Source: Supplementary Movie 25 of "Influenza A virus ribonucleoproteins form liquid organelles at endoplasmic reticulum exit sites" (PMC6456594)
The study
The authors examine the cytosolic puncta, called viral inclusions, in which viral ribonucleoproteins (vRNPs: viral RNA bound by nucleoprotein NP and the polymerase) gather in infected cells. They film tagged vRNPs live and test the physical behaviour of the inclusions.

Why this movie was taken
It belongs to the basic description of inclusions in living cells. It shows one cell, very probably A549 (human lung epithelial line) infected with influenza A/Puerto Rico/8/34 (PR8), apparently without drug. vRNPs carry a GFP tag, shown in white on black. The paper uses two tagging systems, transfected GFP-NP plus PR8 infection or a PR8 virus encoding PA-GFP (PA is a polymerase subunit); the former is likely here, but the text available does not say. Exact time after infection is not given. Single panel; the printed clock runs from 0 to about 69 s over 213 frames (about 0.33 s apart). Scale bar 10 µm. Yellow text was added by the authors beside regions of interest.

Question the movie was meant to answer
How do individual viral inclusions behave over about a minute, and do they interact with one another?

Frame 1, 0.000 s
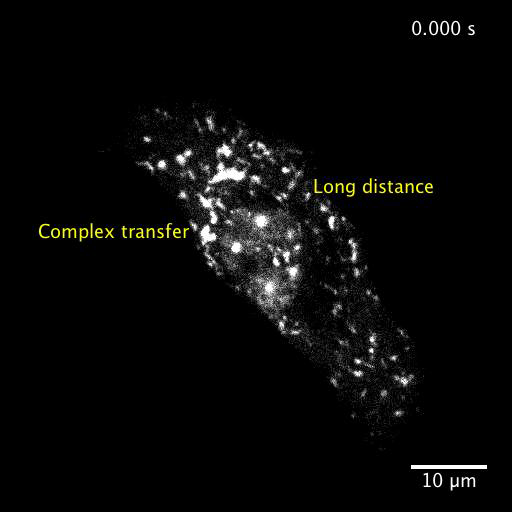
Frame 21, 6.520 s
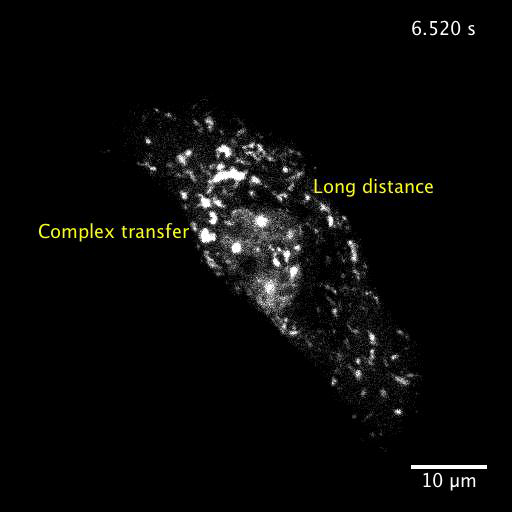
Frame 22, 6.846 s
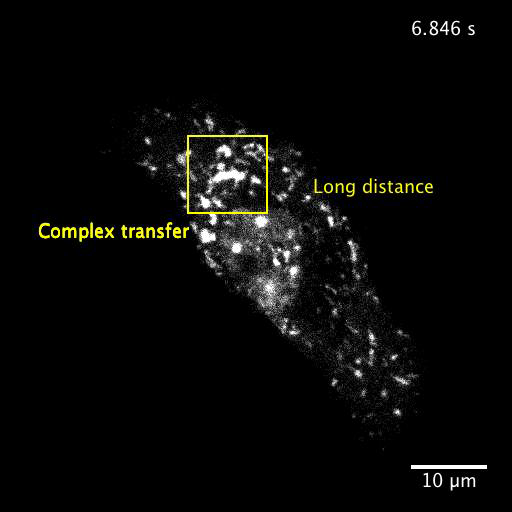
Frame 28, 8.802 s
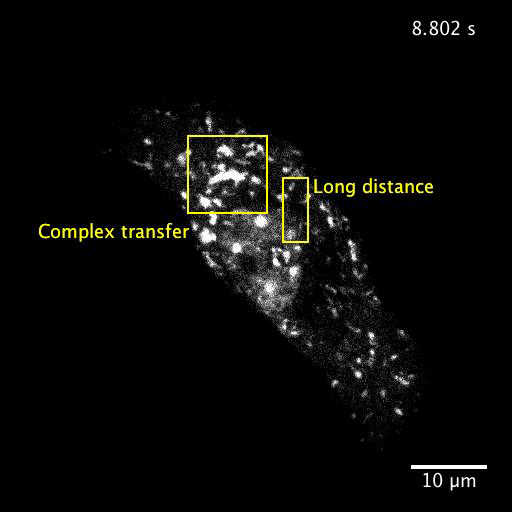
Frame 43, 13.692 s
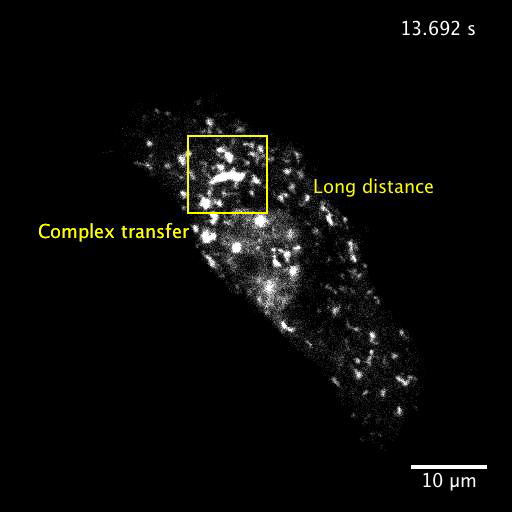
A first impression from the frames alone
A ring about 2 µm across assembles from separate foci over the nucleus, persists to the end, and has a centre that looks darker than the nuclear haze. Seen in frames: until about frame 43 these vRNP foci are a loose group. By frame 49 they outline a nearly closed ring, which keeps its place and approximate diameter to frame 213 while its rim beads shift. The centre looks darker than the surrounding haze, most clearly around frames 182-213. Inference: a ring simply lying above or below the nucleus should let some haze show through its centre. A dark centre therefore hints at a structure that displaces nucleoplasm, such as a cytoplasm-filled nuclear invagination or a vesicle pressed into the nucleus, with vRNPs on its wall. A nucleolus coated at its surface is another option. Contrast between a bright rim and a dim centre could exaggerate the effect. The notes record the ring's persistence but not the dark centre or what it implies about location.

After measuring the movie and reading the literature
Ring of flu genome spots over nucleus
In one cell, a loop of flu ribonucleoprotein spots about 2 µm across lies over or in the nucleus from the first frame to the last with a dim centre, but it sits in a patch of nucleus that is itself dim, and one focal plane cannot show whether it surrounds a pocket, a vesicle or nothing.

What cannot be tested comes first: this is one colour, one plane and one ring in one cell. No z-stack, envelope, nucleolar or vesicle marker exists, so the ring's depth, compartment and cause are untested.

Influenza vRNPs leave the nucleus and gather in liquid cytosolic inclusions. The first reader saw a 2 µm ring of such foci assemble over the nucleus, with a dark centre, and proposed an invagination, vesicle or coated nucleolus.

The ring is real but was already there. Frames 1-15 show the loop and dim core, and the dark basin is found in 11 of 11 windows. Rim coverage is 0.77 at the start and 0.76 in frames 43-60. The reader was partly right about closing: basin depth rises from 27 to 42 and the escape level peaks near frames 41-60, then both relax. Gaps move around the rim throughout.

The dim centre is real, at 25-34 grey levels against 59-65 for broad haze and 7 for cytoplasm. The local comparison cuts both ways. At 3-4 pixels from the rim the outside is 39-45, well below the broad haze, so the ring lies in a dim patch. Yet the inside is lower in 13 of 13 matched comparisons, by 5-15 levels at those distances, and rim blur would hide part of any deficit. Dim spots without rings exist nearby, one at 14-15. Three of four bright foci show no halo and one dips slightly, so display processing is unlikely but not excluded.

Rim behaviour is a weak guide. Two of three rim foci remodel more (0.80, 0.74) than five foci in the haze (0.92-0.96). The third is 0.91, and 5 of 23 cytoplasmic foci are also 0.92 or higher, so the ranges overlap. A loop in Movie 16 shows dim interiors also occur in what looks like cytoplasm, though its centre is no darker than its surroundings. Four other movies were checked only by eye.

Judgement: ordinary loop of inclusions over a dim patch, about 45%; nuclear dent or invagination, about 25% (including shallow dents; the strict lined-pocket case 15%); nucleolar coat 12%; vesicle 10%; remainder artefact or other.

The passages and figures examined do not mention the ring. Supplementary Fig. 1d, drawn from this movie, crops other regions. The nearest paper opened, PMC5680169, shows vRNPs on much smaller vesicles and modified ER. What remains new is a single descriptive example, of low value without z-stacks and markers.

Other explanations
(1) Cytoplasm-filled nuclear dent or invagination with inclusions on its wall, about 25%. For: core about half the broad haze and below its local surround (13 of 13); two rim foci remodel like cytoplasmic ones; near the nuclear edge. Against: core 25-34, not the 7 of cytoplasm (blur could raise it); dimness extends beyond the rim. (2) Small nucleolus or nuclear body with NP at its surface, about 12%. For: GFP-NP nuclei show dark holes (Fig. 2c). Against: the clear hole at (249,265) has no coat; two rim foci remodel more than foci in the haze. (3) Vesicle, vacuole, lipid droplet or swollen ER coated with vRNPs, about 10%. For: vRNPs coat vesicles and modified ER in EM (Fig. 4e; PMC5680169). Against: those vesicles are about 0.1-0.2 µm; the rim is angular and beaded. (4) Display artefact, about 3%: 3 of 4 haze foci show no halo, one a slight dip; some clipping in the core. About 5% left for none of these. All figures are judgements.

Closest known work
Nearest paper opened: PMC5680169 (by keyword): vRNPs on modified ER from the nuclear envelope outward and on coated vesicles around 200 nm. Same: vRNPs arranged on internal membranes near the nucleus. Different: EM, far smaller, no 2 µm loop over the nucleus. Left as new: only that one 2 µm loop persists about 69 s over a dim patch in one cell. Also opened by keyword: PMC8725578, NP in nucleoli at 5-7 h, mainly cytoplasmic by 9 h, fixed cells; PMC10607852, inclusions grow irregular with time and single planes can misread shape; PMC4792379, live NP-mCherry/PB2 imaging, no ring in the passages read. Search hits not opened: PMC2771073, nuclear NP mobility; PMC9243388, nucleoplasmic reticulum, not influenza. Seven searches gave no influenza nuclear-invagination ring.

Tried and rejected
Assembly near frame 49: rejected as de novo formation, but a transient tightening at 41-60 is real in two measures. Halo and clipping: insufficient. Core as dark as cytoplasm: no, 25-34 vs 7. Mobility as a compartment test: weak, because cytoplasmic and haze foci overlap. First mobility script failed. Cytoplasmic percentiles printed in checks include overlay text and scale bar; 23 foci were hand-picked from the list in a check, which also excludes the authors' busy boxed area. Whole-frame basin detection also hit letters and was not used to count rings. My earlier draft gave the core deficit as 4-11 levels; the tables give 5-15 at 3-4 px.

